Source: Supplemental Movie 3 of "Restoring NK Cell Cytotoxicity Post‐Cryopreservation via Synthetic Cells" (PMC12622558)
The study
The authors culture primary human natural killer (NK) cells alone or together with activated T cells, then test their movement and their action on tumour cells.

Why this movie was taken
It compares NK cells with two culture histories against the same targets in a 2D assay. Left panel (NK): NK cells cultured alone. Right panel (Iso NK): NK cells isolated with CD56 magnetic beads from co-culture with bead-activated T cells. Targets are K562 cells expressing pCasper, a GFP-RFP FRET reporter with a caspase cleavage site: cells with intact reporter appear yellow to orange, apoptotic cells turn green, and necrotic cells lose all fluorescence. NK cells carry no stated label; grey is transmitted light. Non-fluorescent cells are not individually identified. Effector-to-target ratio 2.5:1, 37 °C, 20× objective, one image every 10 min for 4 h. Scale bars 40 µm. No clock is printed. The file's caption gives Movie 3; a 3D movie in the paper has the same panel labels, so the assay and timing are slightly unsure.

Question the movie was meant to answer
What happens to the target cells over time, by which type of death if any, and do the two panels differ?

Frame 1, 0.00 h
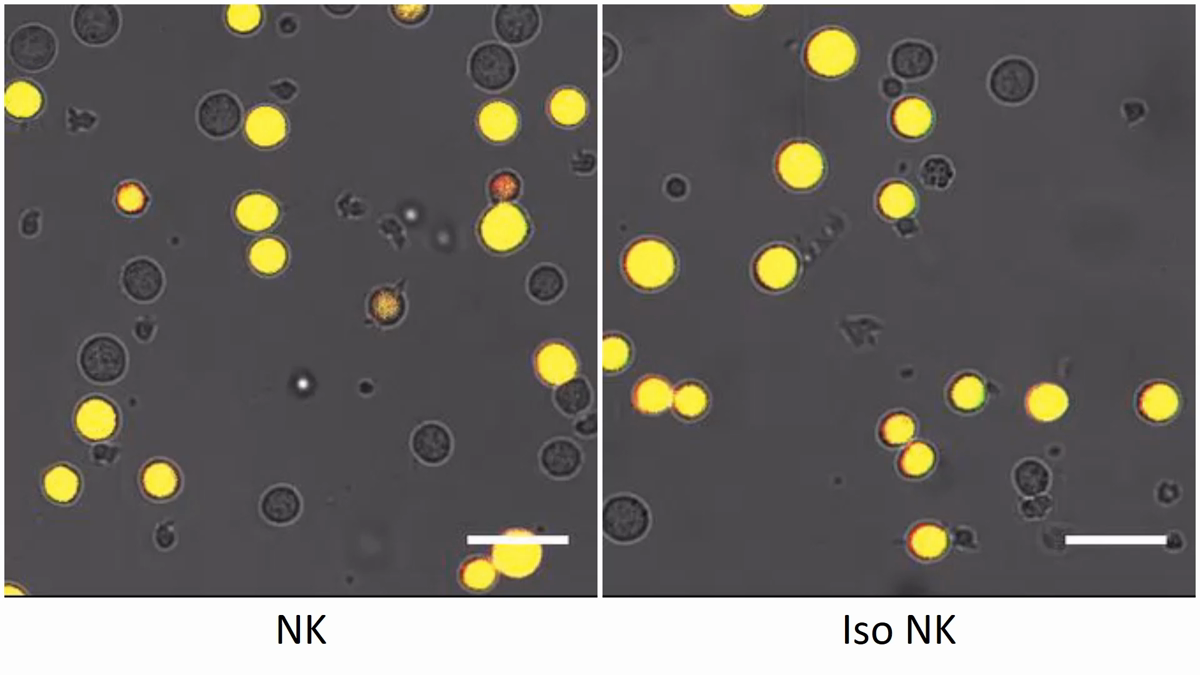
NK cells kill by touch: they crawl, probe a neighbour and, if activating signals outweigh inhibitory ones, form a synapse and release perforin and granzymes. K562 cells carry almost no MHC class I, so they give NK cells little inhibition and are classic targets. Granzyme B, or death-receptor ligation, can activate caspases, which cut the pCasper linker and abolish FRET, leaving the GFP signal dominant. Heavy membrane damage instead lets the reporter leak out, so fluorescence vanishes. The experiment asks whether earlier co-culture with activated T cells changes how fast, and by which route, NK cells kill.

At the start, almost all reporter-bearing K562 cells in both panels are round, bright and in the intact-reporter state. The thin coloured rims on one side are probably channel misregistration rather than cleavage. A few small, dim, speckled cells on the NK side may already be unhealthy or express little reporter, so they should not be counted as kills. The small, irregular unlabelled cells are probably NK cells, and some already touch targets, especially on the Iso NK side. The larger round unlabelled cells, more numerous on the NK side, could be K562 cells without reporter or ones that lost it before filming.

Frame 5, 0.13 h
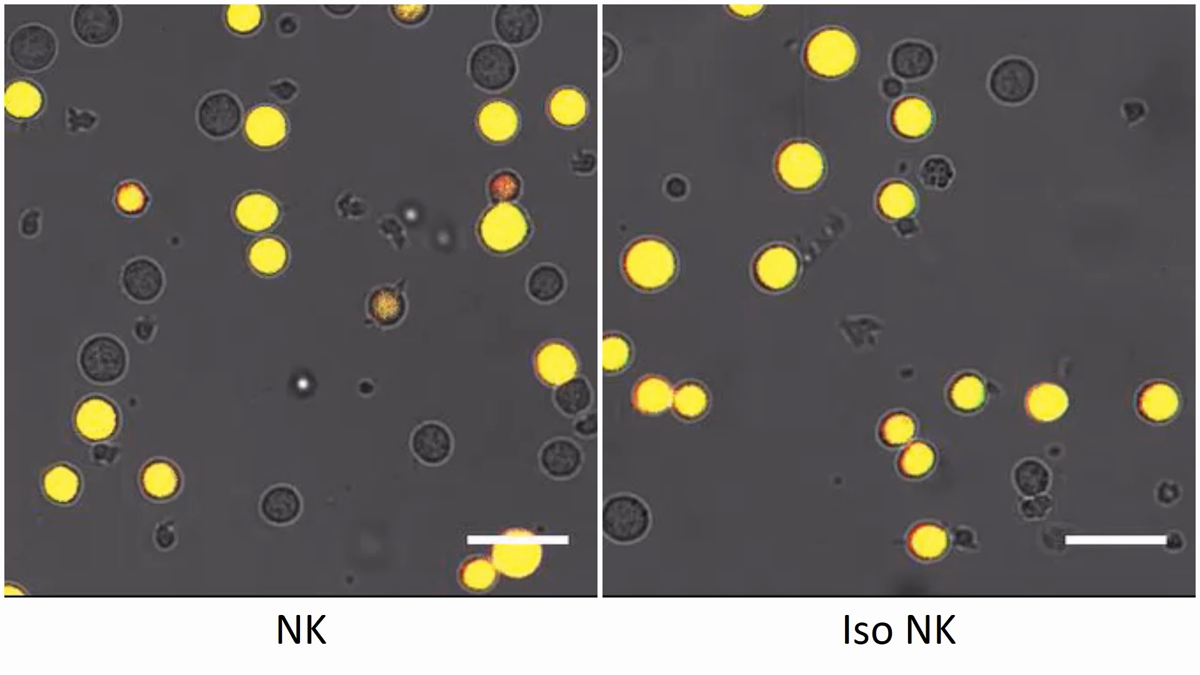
No biological change can be read from this interval. Every K562 cell keeps the same shape and the same intact-reporter signal in both panels, and even the small, irregular probable NK cells hold exactly the same outlines and contacts. Living NK cells typically crawl several micrometres per minute and constantly reshape their leading edge, so such complete stillness over about eight minutes would be implausible. With one image taken every 10 min, these frames are almost certainly the same exposure repeated.

The stillness therefore does not show that the NK cells are slow, that the existing contacts are stable synapses, or that the targets resist attack. The first real test of whether those contacts lead to caspase activation or reporter loss comes with the next acquired image.

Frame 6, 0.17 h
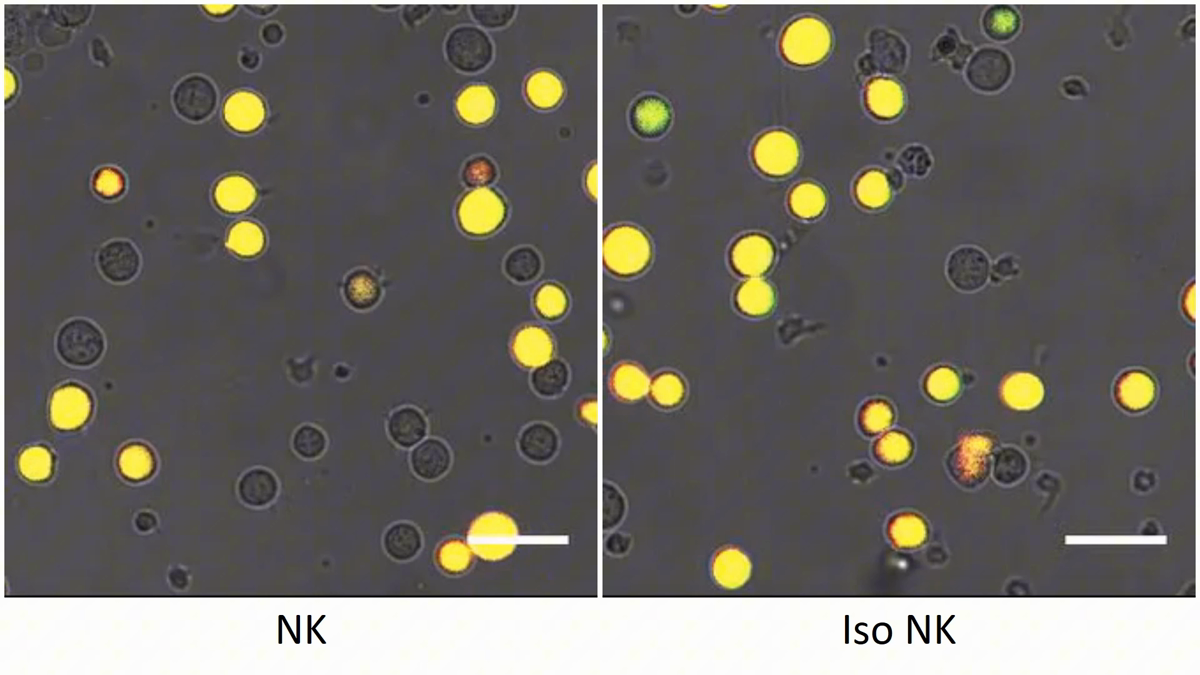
The first real change arrives: probably apoptotic K562 cells are now present on the Iso NK side, but this interval does not show their killing. Two dimmer cells there carry GFP-shifted pCasper, with GFP about 1.3 to 1.5 times RFP on the display against about 0.9 in intact neighbours. That suggests partial caspase cleavage, though weak RFP in a dim cell could also tint it. Allowing for the drift of the field, neither sits where an intact target was before. They probably settled or floated in already altered, as several intact K562 cells also newly appear in both panels. Early NK attack in suspension or background apoptosis could each explain them.

A patchy, dim, irregular reporter cell also appears beside a round unlabelled cell; it may be damaged, but without its history it cannot be called necrotic.

The K562 cells I can follow keep intact reporter, including those touching probable NK cells. Several of these small cells have moved or changed shape. On the NK side one has left its target, and another target, lowest in its column, is now drawn to a small point toward a flattened, irregular cell. So contact alone has not yet triggered visible caspase cleavage.

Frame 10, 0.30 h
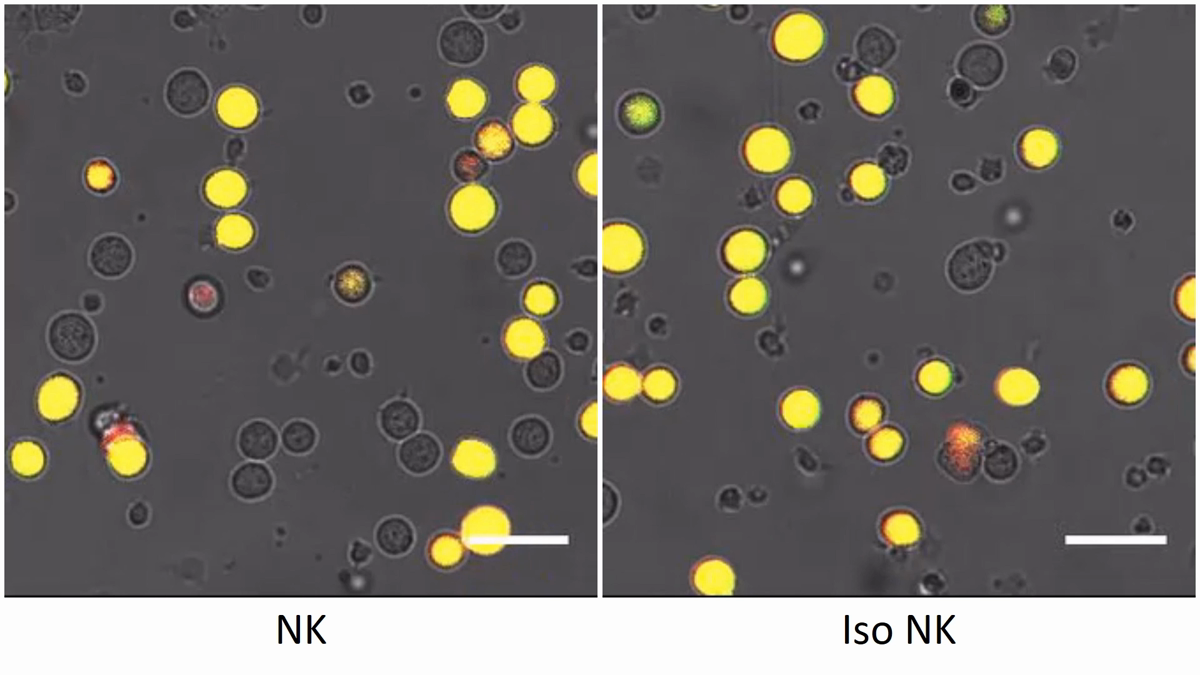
NK cells are still arriving and searching, and no K562 cell I can follow switches from intact to caspase-cleaved reporter over this one new image. More small, irregular probable NK cells now lie among the targets in both panels, and several intact K562 cells have also appeared, so cells are still settling and the local effector-to-target ratio is still changing.

On the Iso NK side, the two dim GFP-shifted cells lose signal and their GFP excess shrinks to about 1.1 to 1.2 times RFP. Cleavage cannot reverse, so focus or fading of a weak signal is likelier than an advancing caspase wave. The patchy cell has also lost part of its brighter signal, which could be leakage through a failing membrane. Elsewhere, a round unlabelled cell that a small cell was already touching has become elongated with that cell still at its edge, which may be an engagement whose outcome the reporter cannot show.

On the NK side, one K562 cell gains a ragged, RFP-dominant mass beside an irregular cell. That is not the cleavage signature. A pale, out-of-focus RFP-tinged cell nearby suggests targets still settling between channel exposures, so movement is the likelier explanation, with a damaged neighbour or debris possible.

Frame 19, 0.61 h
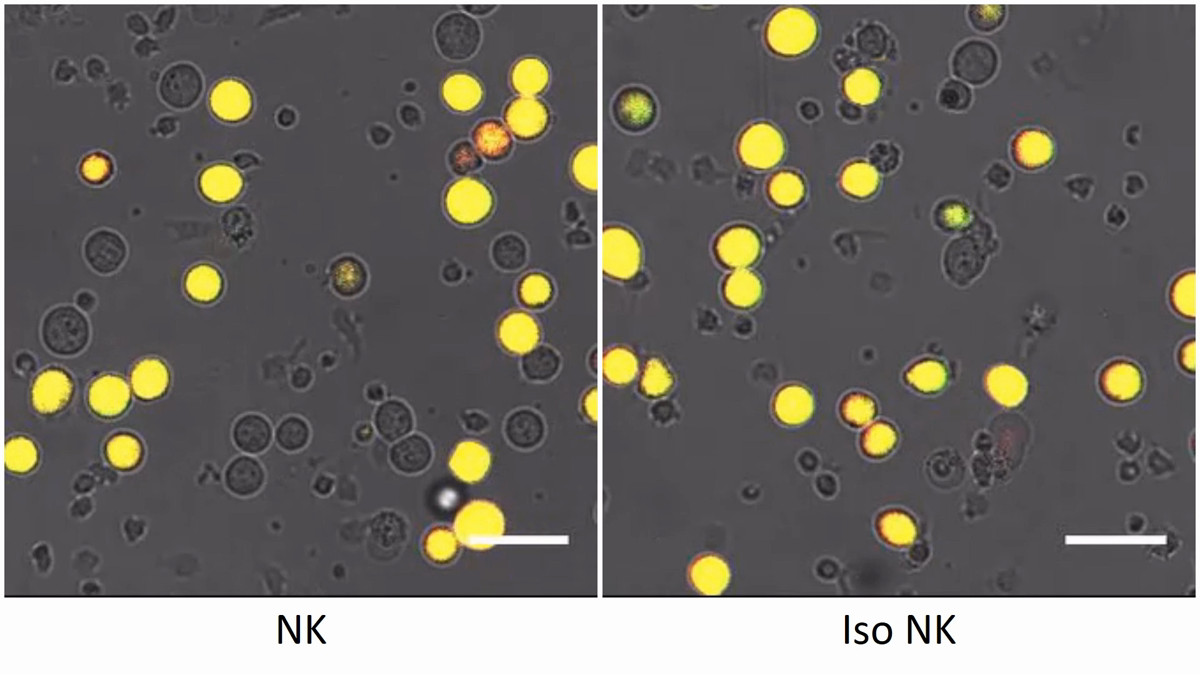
NK attack now produces its first death I can follow from an intact target, and it is on the NK side. The lowest K562 cell of a stacked trio had an irregular probable NK cell at its edge. It went from bright, intact reporter to a patchy remnant within one acquisition, with roughly a tenth of its signal left, then to a granular, almost non-fluorescent body. What remained kept the same overall GFP-to-RFP balance as intact neighbours, about 0.9, apart from small GFP-tinted specks. Parallel loss of both signals, with some spilled beside the cell, suits membrane rupture, probably by perforin; in T-cell killing of pCasper targets the same parallel loss defines primary necrosis (PMC9043813). A brief caspase phase between images cannot be excluded.

On the Iso NK side, the patchy RFP-dominant cell has nearly emptied into a pale, swollen ghost amid small cells, which supports the earlier leakage reading. A K562 cell with a GFP-rich edge, newly arrived there, then dims to about half. Nearby K562 cells turn pointed but keep intact reporter. Some unlabelled round cells become granular in both panels, probably dying unreported.

The earlier RFP-dominant mass was probably a K562 cell settling between channel exposures, since extra intact cells now lie there. Rupture is the clearest route so far, and no panel difference is established.

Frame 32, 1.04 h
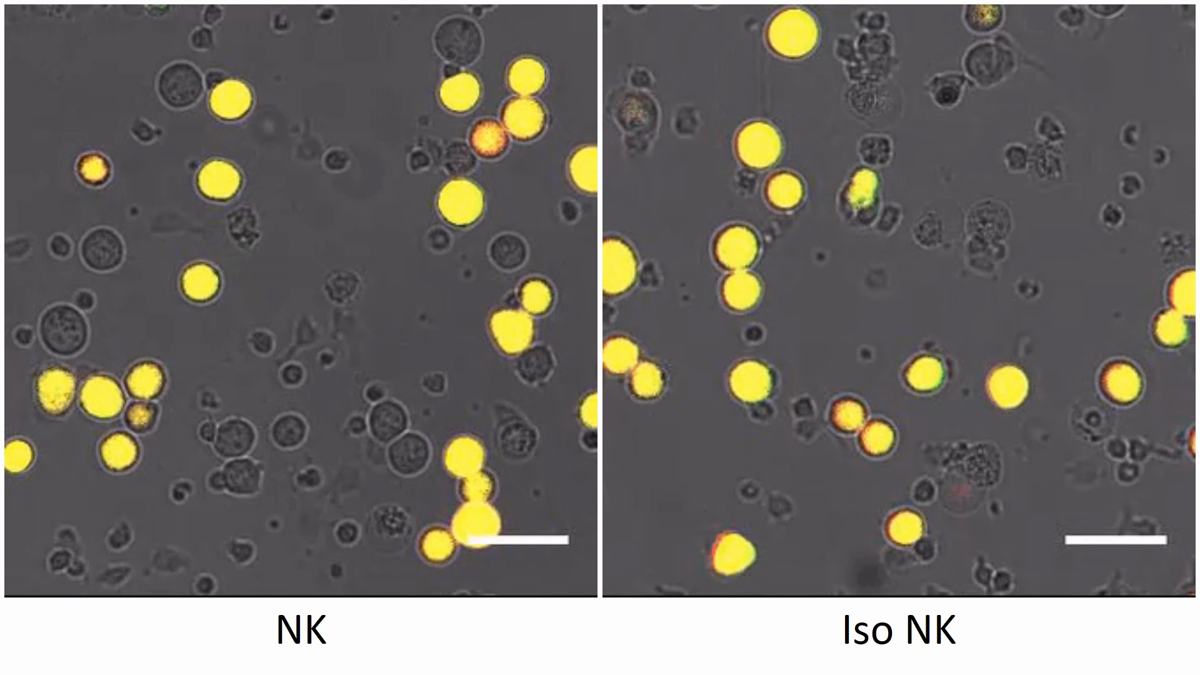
Iso NK cells now show the full sequence from contact to death in a target I can follow. A K562 cell beneath a cluster of irregular, probable NK cells shifts to GFP within one acquisition, GFP rising from 0.9 to about 1.3 times RFP. It dims to GFP speckles in the next image and ends as a swollen, non-fluorescent ghost. Caspases therefore act first and the membrane fails soon after, so lost fluorescence alone does not rule out apoptosis. Such speed suits granzyme B delivered through perforin: in other NK assays caspase-3 activity follows granzyme B activity within about 6 min (PMC6092488).

A neighbouring K562 cell, surrounded by small cells, shrinks and buds, with partial GFP shift. Another bright target is abruptly replaced by a granular, unlabelled body, probably lysis or cleavage too brief to catch. The recently arrived cell with the GFP-rich edge empties. The dim GFP-tinted cell at upper left keeps its signal until small cells lie over it in the last image, where almost none is left; whether it leaked or is covered is not yet clear.

On the NK side, two already dim cells lose their remaining signal. The outer cell of the lower-left cluster, touched by a small cell, becomes speckled, a slow injury without GFP shift. Most other bright K562 cells stay intact despite contacts. Iso NK cells are beginning to look faster, but few targets are involved.

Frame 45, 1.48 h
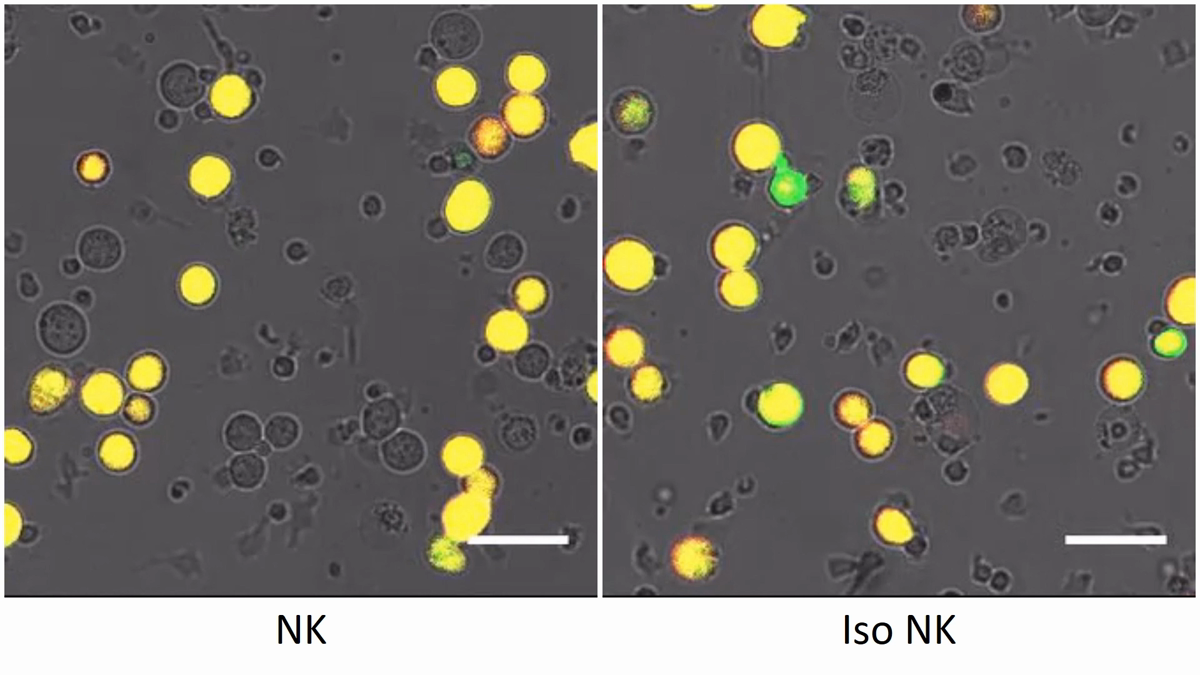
Caspase-driven killing is now spreading through the Iso NK side. The smaller K562 cell of an upper pair, with probable NK cells beside it, keeps intact reporter until the last new image. It then becomes strongly GFP-dominant, with an irregular outline and a projection against its neighbour, probably apoptotic blebbing. A K562 cell at the far edge shrinks and gains a GFP-dominant margin, while a dim, speckled one shifts over several images, so the death programme does not run at one speed. A central target dragged or pushed along with a small attached cell shows a GFP-rich margin, but movement between channel exposures could mimic that. The lowest target becomes patchy without a clear GFP shift, suggesting reporter loss. At upper left a cell with the former dim signal is back where one had almost vanished, so that loss was either temporary covering or another cell has taken its place; it should not be counted as a death.

NK cells cultured alone can trigger this route too. A K562 cell below the stack, intact and next to a small cell in the previous image, becomes patchy, shrunken and GFP-shifted. The speckled cell of the lower-left cluster now condenses a compact body within a patchy, RFP-tinged remainder, a slower injury. Most bright targets there survive. The Iso NK lead strengthens, though saturated signal may hide early cleavage in both panels.

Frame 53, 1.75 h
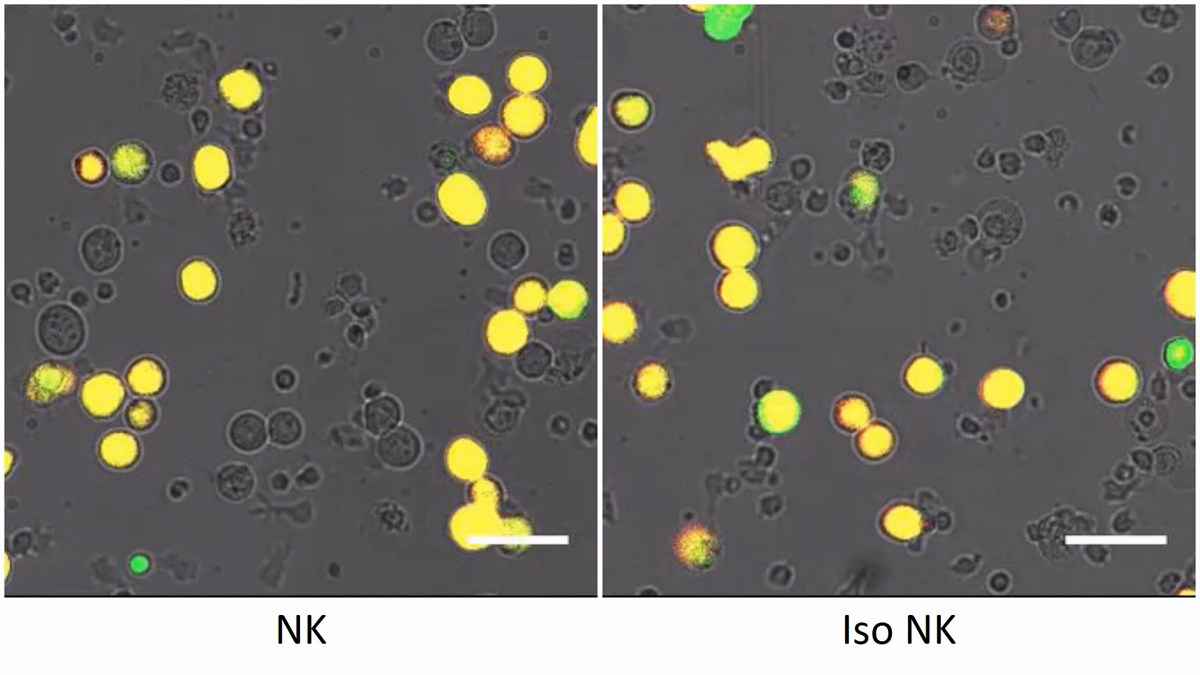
On the Iso NK side, targets that commit to caspase activation now go on to lose membrane integrity. The strongly GFP-dominant K562 cell of the upper pair breaks into dim, GFP-containing patches by the next new image, then becomes a granular body almost without signal. Its bright partner, a round cell about 18 µm across, then becomes lobed while its reporter stays intact; division, early blebbing or being pulled by a neighbour are all possible. The far-edge cell becomes GFP-dominant throughout. At the upper edge a large, irregular GFP-dominant cell appears, probably the intact target seen there before, though drift leaves its identity unsure. The central target's GFP-rich rim persists while the cell barely moves, making slow or saturation-masked cleavage more likely than a movement artefact.

On the NK side, the patchy target at the left of the lower cluster resolves into a compact, GFP-shifted body inside a ragged, RFP-tinged remainder, a death that has taken several images rather than one. Other GFP-shifted cells and a small GFP-dominant body newly enter view, so their killing was not seen. Two large unlabelled cells also turn granular, probably dying, so reporter counts may understate killing there. Iso NK still appears ahead.

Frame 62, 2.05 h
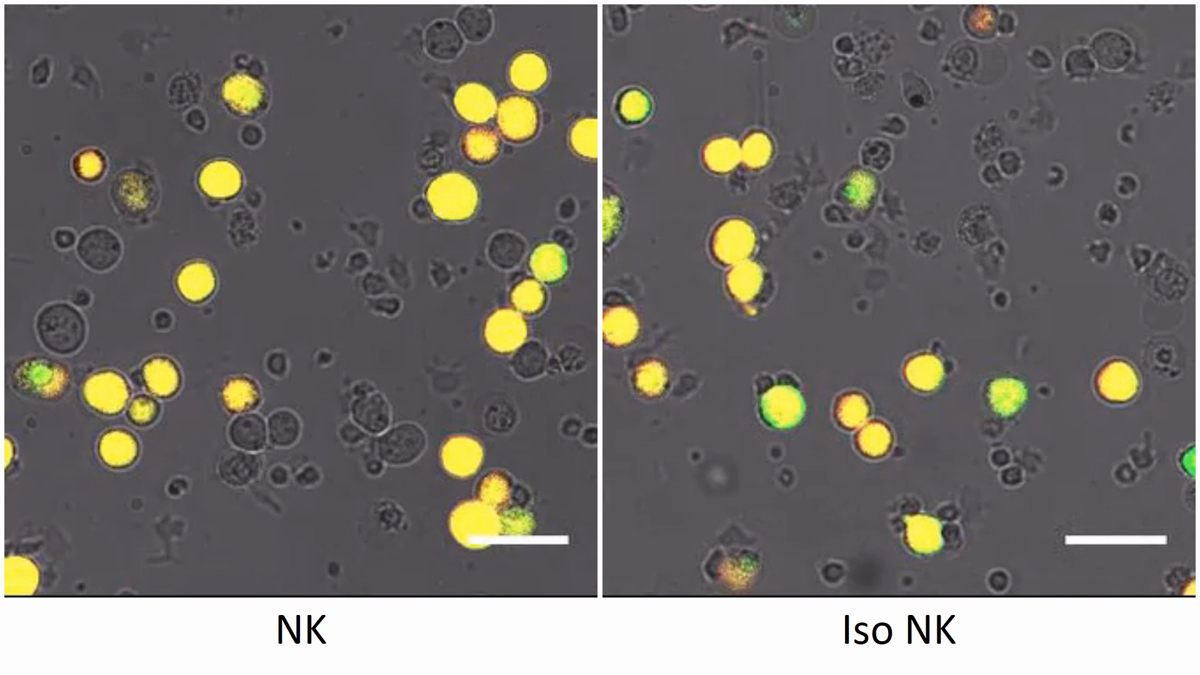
Iso NK cells trigger another caspase-driven death here, in a target I can follow from the intact state. The bright K562 cell right of the central pair first gains a notch and flat edge with a GFP-rich margin. By the next new image it is dimmer, shrunken and GFP-dominant, so cleavage spread through the cell in about 10 min, consistent with granzyme delivery. A K562 cell at the left edge also turns speckled and GFP-shifted. The lowest target and the lower cell of the vertical pair each grow a pointed projection beside small, probable NK cells while keeping mostly intact reporter. The large GFP-dominant cell above disappears; a round, nearly empty body with faint GFP speckles then shows at the upper edge, so emptying after cleavage is possible, but its identity is unsure.

The lobed partner cell resolves into two round, intact K562 bodies about 13 and 14 µm across, which together hold over four-fifths of the volume of the single cell of about 18 µm. Division under NK attack is therefore the best reading, although arrival of a second cell was not excluded.

NK cells cultured alone also progress: the GFP-shifted target at upper left fades to a dim, speckled remnant that still holds some reporter, and a bright one above it becomes speckled and GFP-tinged. The Iso NK lead persists, but narrowly.

